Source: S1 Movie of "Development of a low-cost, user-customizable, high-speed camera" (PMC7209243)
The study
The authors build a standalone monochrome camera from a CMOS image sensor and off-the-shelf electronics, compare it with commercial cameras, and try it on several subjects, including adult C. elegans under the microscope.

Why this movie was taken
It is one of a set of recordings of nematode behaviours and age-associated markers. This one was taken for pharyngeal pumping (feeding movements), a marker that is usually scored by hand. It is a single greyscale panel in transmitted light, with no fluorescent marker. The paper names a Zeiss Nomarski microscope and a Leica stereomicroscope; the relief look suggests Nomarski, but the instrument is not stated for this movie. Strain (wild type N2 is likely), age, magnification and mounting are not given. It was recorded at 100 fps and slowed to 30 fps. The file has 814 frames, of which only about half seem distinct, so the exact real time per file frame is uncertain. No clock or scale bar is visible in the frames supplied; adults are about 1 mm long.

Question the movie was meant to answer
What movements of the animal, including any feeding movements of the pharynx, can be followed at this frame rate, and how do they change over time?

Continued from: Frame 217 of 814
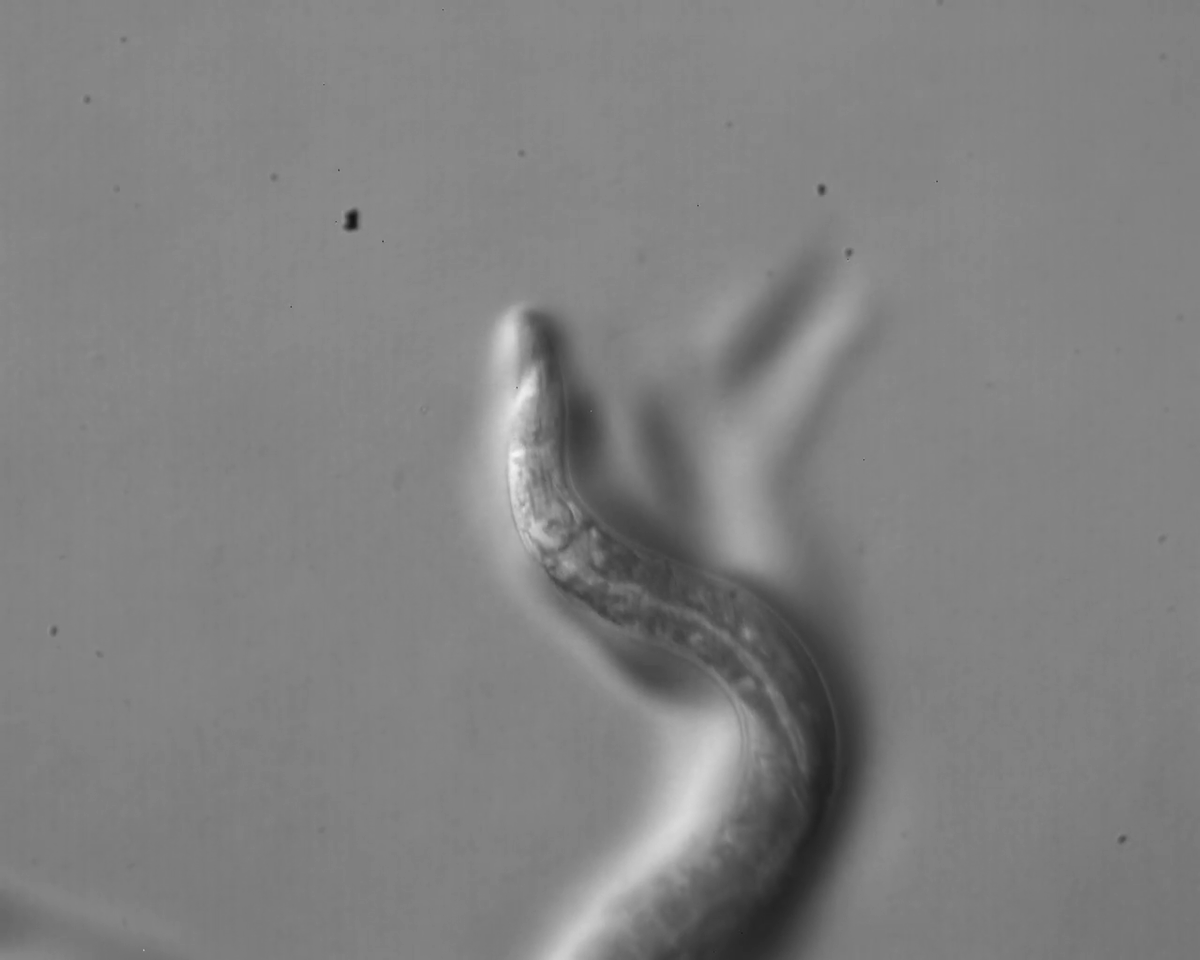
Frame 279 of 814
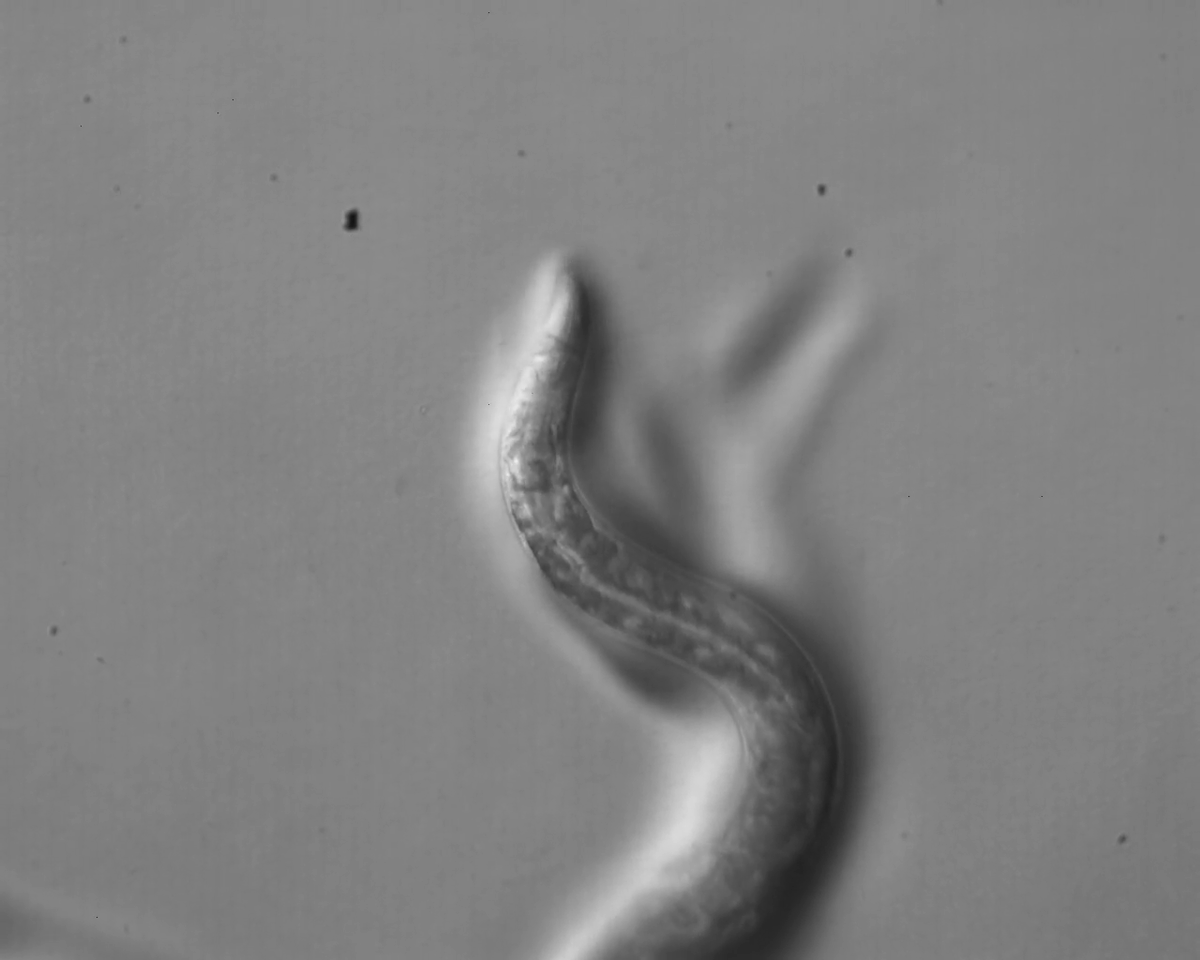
The worm makes a fast head sweep, crawls clearly forward and keeps pumping. After a slight further opening, the head curls back toward its concave side, most quickly in the middle of the interval. It then uncurls and reaches forward. Head muscles on the concave side probably shorten and then relax as the opposite set pulls. This reversal takes roughly 0.3–0.6 s while the rear bend hardly changes, which supports foraging superimposed on a slower body wave.

The furrows stay put, so the advance is the worm's own. The pharynx–intestine junction gains about four fifths of a body width, moving a little faster as the head uncurls, and both body bends stay nearly in place as the trunk slides through them. The body muscles are therefore probably passing contraction tailward, which holds the bends still relative to the ground.

The grinder's dark centre opens and shifts toward the head three times, again about 20 file frames apart, even while the head bends. The sweep therefore changes how the bulb is seen but not its rhythm, as expected if head muscle and pharyngeal muscle are driven separately.

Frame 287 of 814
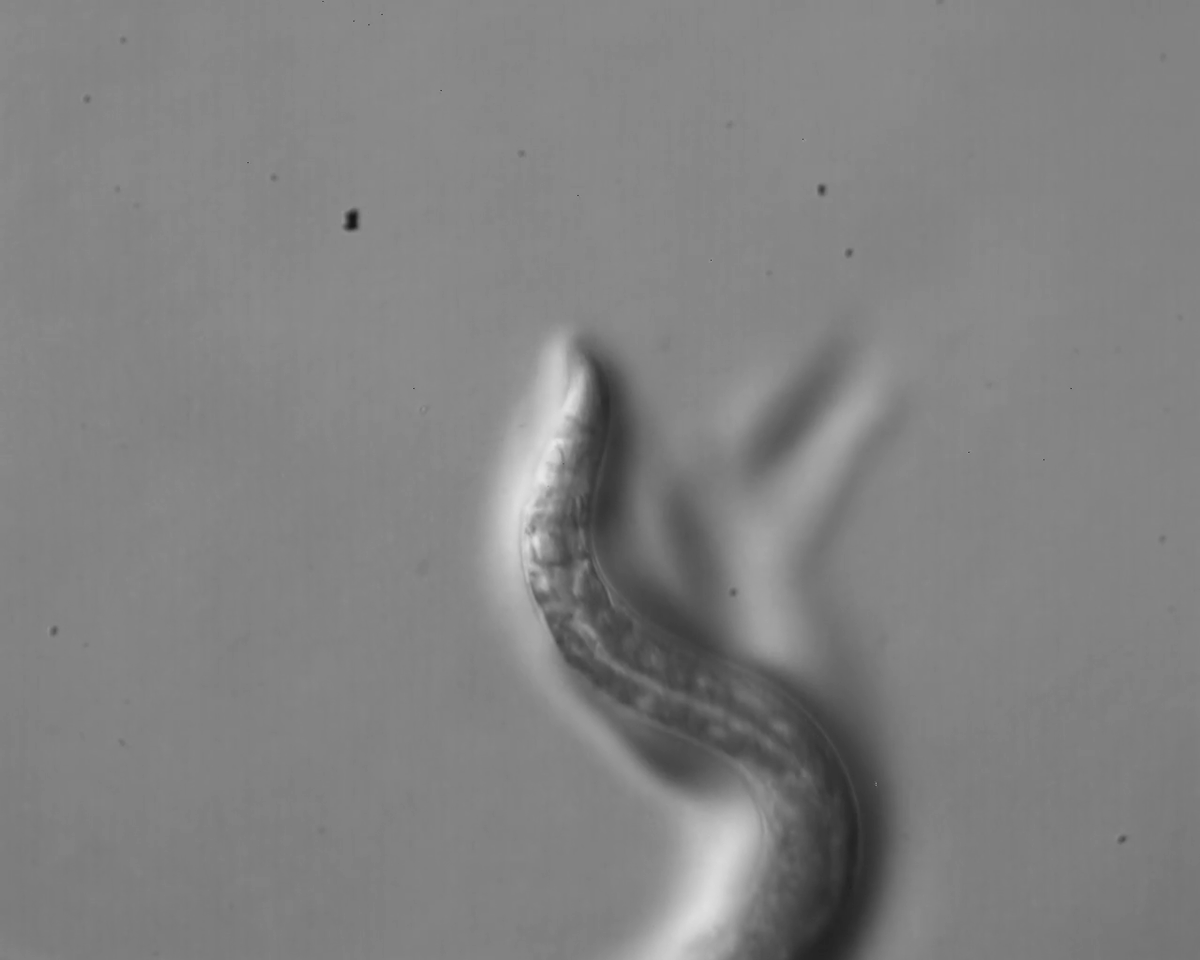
The worm keeps uncurling the front of its head while the trunk holds its S-shape. Measured against the terminal bulb, the nose tip swings a little farther away from the head's concave side, extending the reach of the last interval. Muscles on that side are probably still relaxing while those opposite pull, although the tip's soft focus makes the size uncertain.

Most of the displacement is passive: the furrows and both body bends are carried together, abruptly at first and then more slowly, as when the stage is re-centred. The bulb gains about a tenth of a body width on those furrows, so forward crawling continues at close to its recent pace.

The bulb's dark centre gives way to a bright, divided interior, but focus is lost and regained at the same time, so this is not a separable stroke. About 0.04–0.08 s is less than half a stroke at the rhythm already seen. The gut lumen shows no squeezing.

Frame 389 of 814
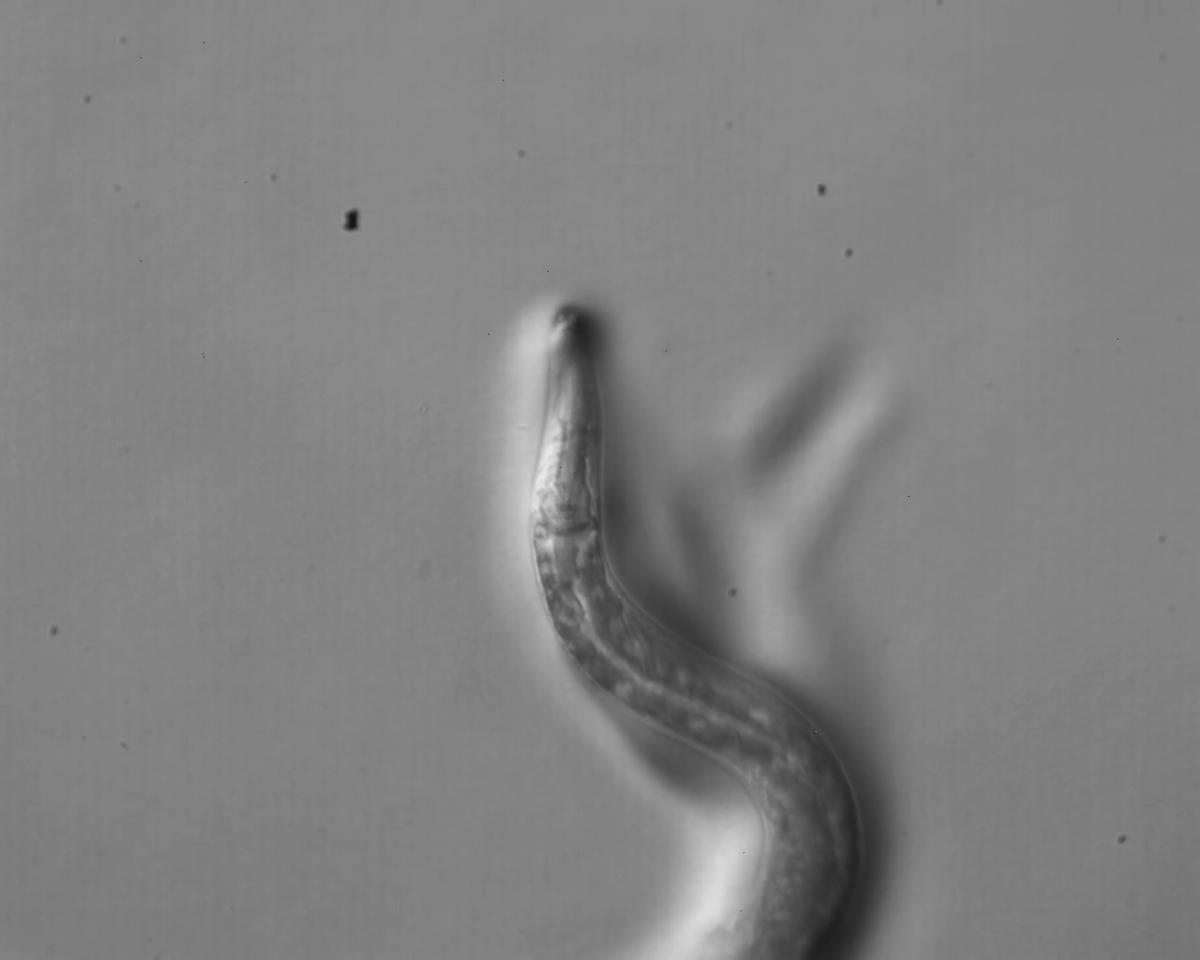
The worm pumps steadily as it explores with its nose and creeps forward. The grinder shows as a dark bar across the bulb that jumps toward the head, holds there, then drops back toward the pharynx–intestine junction, five times at almost equal intervals of about 20 file frames. Its travel, roughly a tenth of a body width, repeats while the junction line behind it stays comparatively still, so refocusing or whole-body motion cannot explain it. Pharyngeal muscle is probably contracting on each forward jump and relaxing on each return.

Against the fixed furrows, the junction advances by rather less than half a body width at a slow, fairly even pace. Both body bends hold nearly still, consistent with the trunk sliding along its track.

The nose moves more irregularly. It first draws back slightly toward the advancing bulb, probably by tilting, then reaches forward and blurs. Next it sweeps away from the head's concave side and swings partly back, returning to focus and leaving the head nearly straight. This tip movement, not shared by the trunk, supports foraging by head muscles that probably includes bending out of the focal plane.

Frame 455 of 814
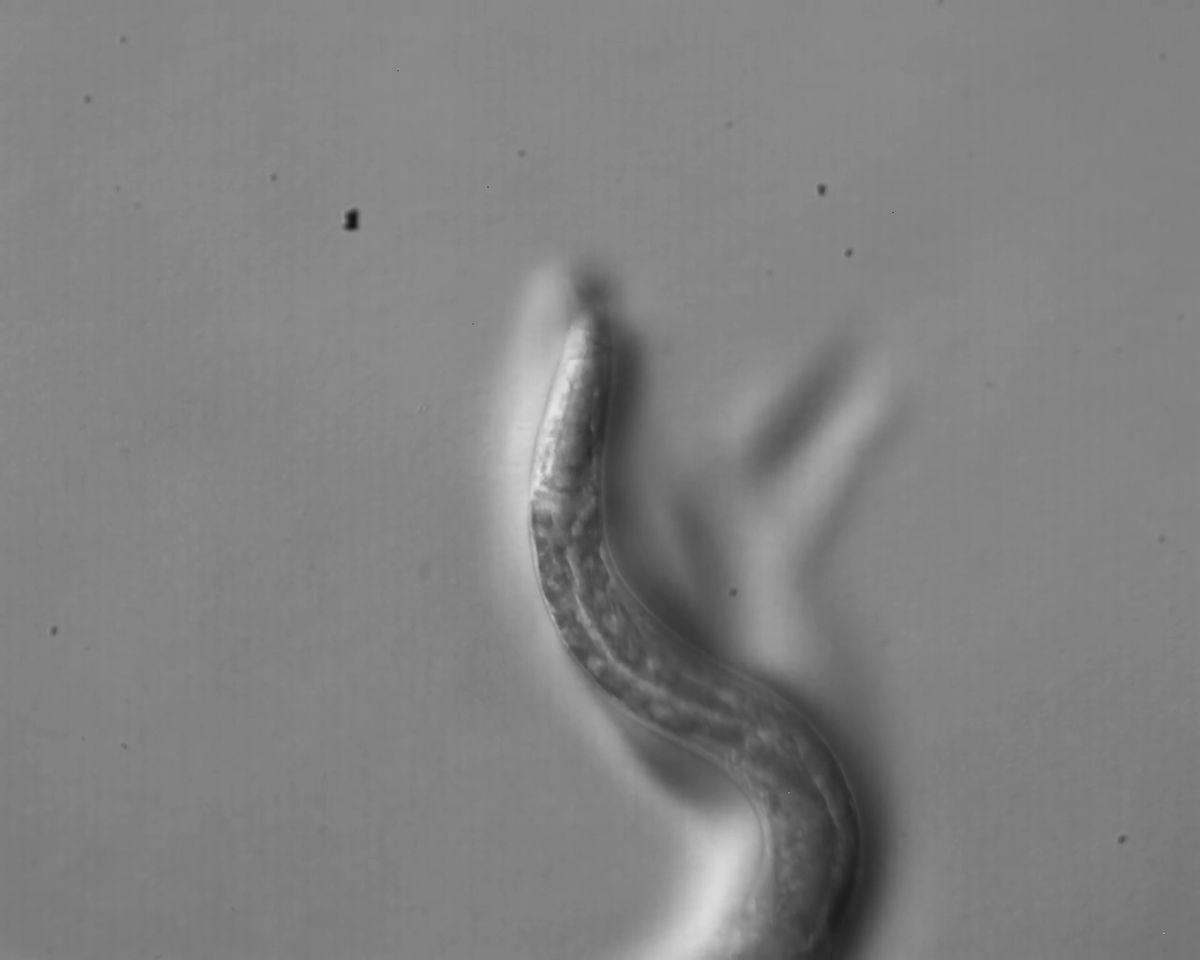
The worm makes another foraging sweep, this time toward the concave side of the bend just behind the bulb. The nose swings that way quickly in roughly the first third of the interval, so head and neck form one continuous curve. Head muscles on that side are probably shortening. The nose then drifts partway back and reaches forward while its tip blurs progressively, although the bulb region stays recognisable. This suggests that the head also tilts out of the focal plane, as its finely controlled muscles allow.

Pumping continues through the sweep: the grinder bar jumps toward the head and returns three more times, still about 20 file frames apart, though it grows fainter as focus changes.

Beneath this, forward crawling continues slowly. The pharynx–intestine junction gains nearly half a body width against the still furrows, mostly after the sweep, while both body bends stay nearly in place. The pale lumen looks kinked just behind the junction, which could be bending or a different optical plane rather than gut contraction.

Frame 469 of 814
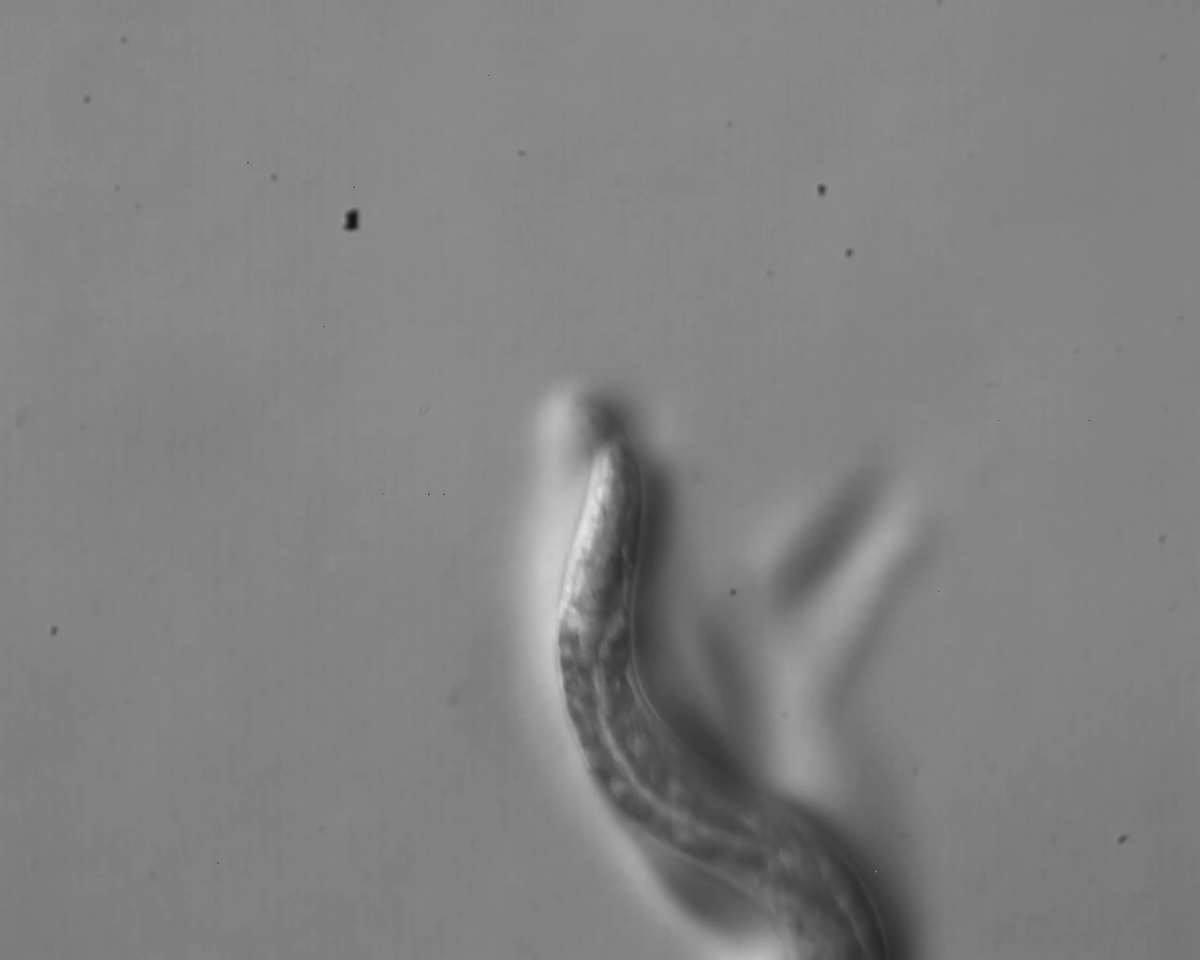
The worm mostly holds its posture while being carried passively. The neck and rear bends keep their shape, and the pharynx–intestine junction and the furrows shift by nearly the same amount, fastest early on and then more slowly, as when the stage is re-centred. The junction and the intestine still gain just under a tenth of a body width along the track, so slow forward crawling probably continues.

The nose stays blurred, with its tip leaning away from the concave side of the neck while the head behind it keeps the curve of the last sweep. Head muscles therefore probably maintain the tilt. The nose may draw back very slightly toward the bulb, but the change is close to what refocusing could produce.

The pale gut lumen looks straighter just behind the junction after a brief loss of focus. Its earlier kink was therefore more likely a matter of optical plane than gut contraction. The bulb's interior is too soft for a complete grinder stroke to be followed, and this span is shorter than one stroke at the rhythm seen before.

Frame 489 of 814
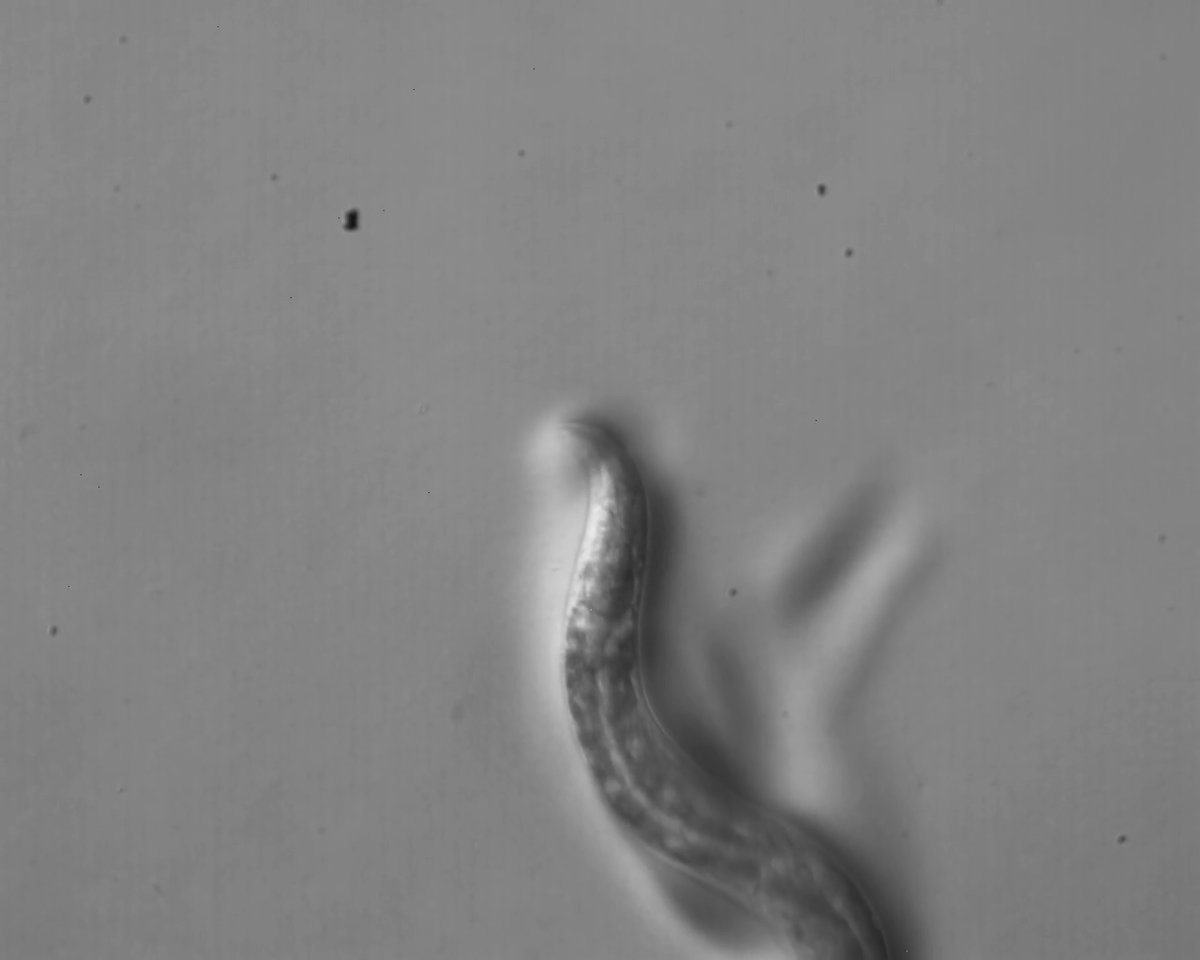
The worm curls the front of its head away from the concave side of the neck while the trunk holds its shape. The nose hooks over and draws back toward the bulb, faster at first and then gradually. Its curved edge sharpens, so the tip probably also tilts back toward the focal plane. Head muscles on the inside of the hook are probably shortening, as in another foraging movement.

The trunk meanwhile keeps creeping forward: beyond the small shift shared with the furrows, the pharynx–intestine junction and the intestine behind it slide about a fifth of a body width along the track. The drawing-back of the nose is therefore the head's own bending, not a retreat of the whole animal.

A curved line sharpens just ahead of the junction, probably the rear edge of the terminal bulb. A faint forward shift of the presumed grinder appears about midway and fades, which fits one further stroke on the earlier rhythm, but the bulb's soft interior leaves it uncertain.

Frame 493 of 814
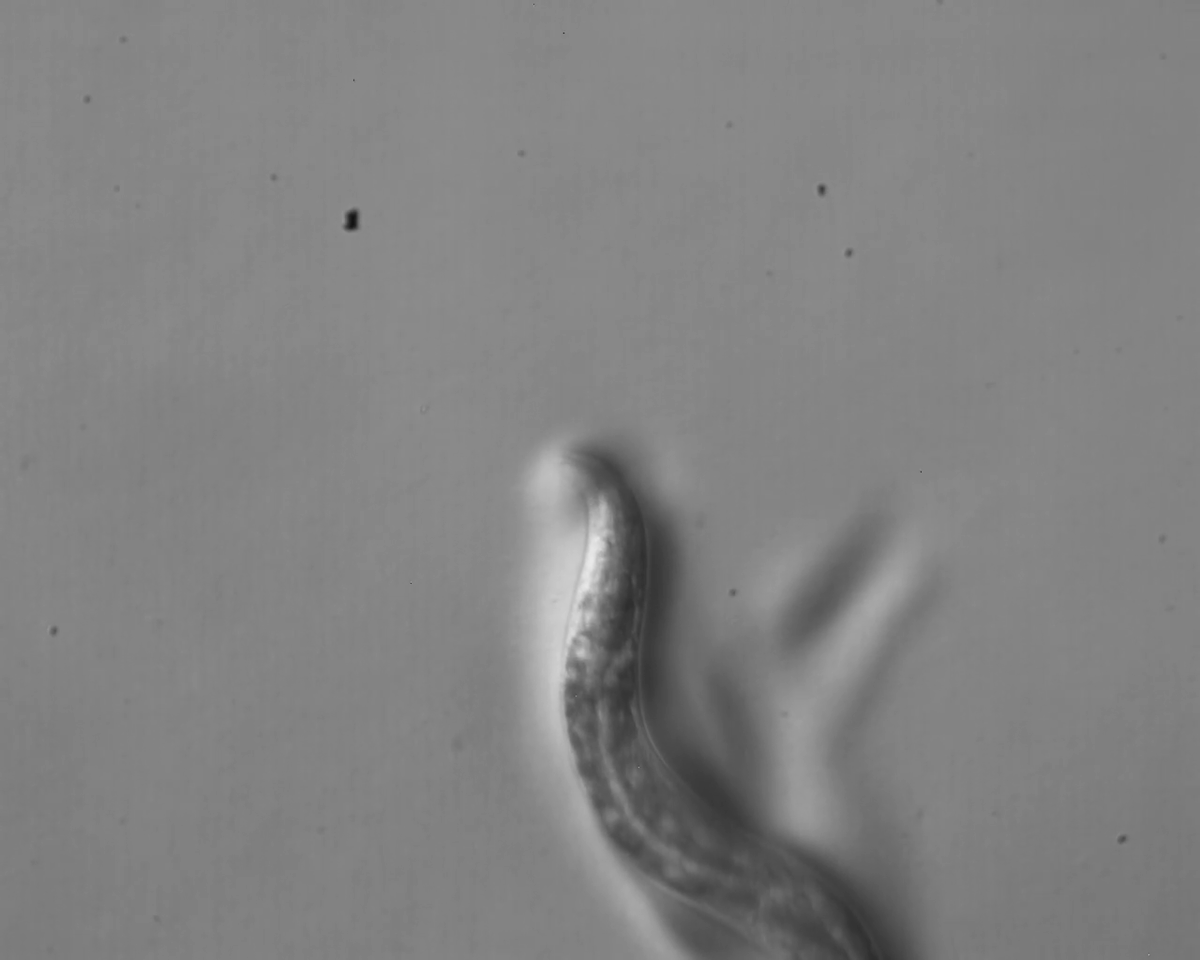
The worm holds its posture, and the nose hook formed in the last interval neither tightens nor opens. Head muscles on the inside of the hook therefore probably stay shortened, with the foraging movement at or near a pause. The neck bend and the rear bend also keep their shape.

The nose, the pharynx–intestine junction and the furrows all shift by nearly the same amount, so the animal is again being carried by the stage. The trunk has stopped sliding along its track, so forward crawling has paused.

The curved line at the presumed rear edge of the terminal bulb softens, partly returns, then softens again as sharpness varies across the whole neck. This fits motion or focus blur better than a grinder stroke. The gut lumen keeps its course and width. About 0.02–0.04 s is only a small part of one stroke, so this stillness says nothing about whether pumping continues.

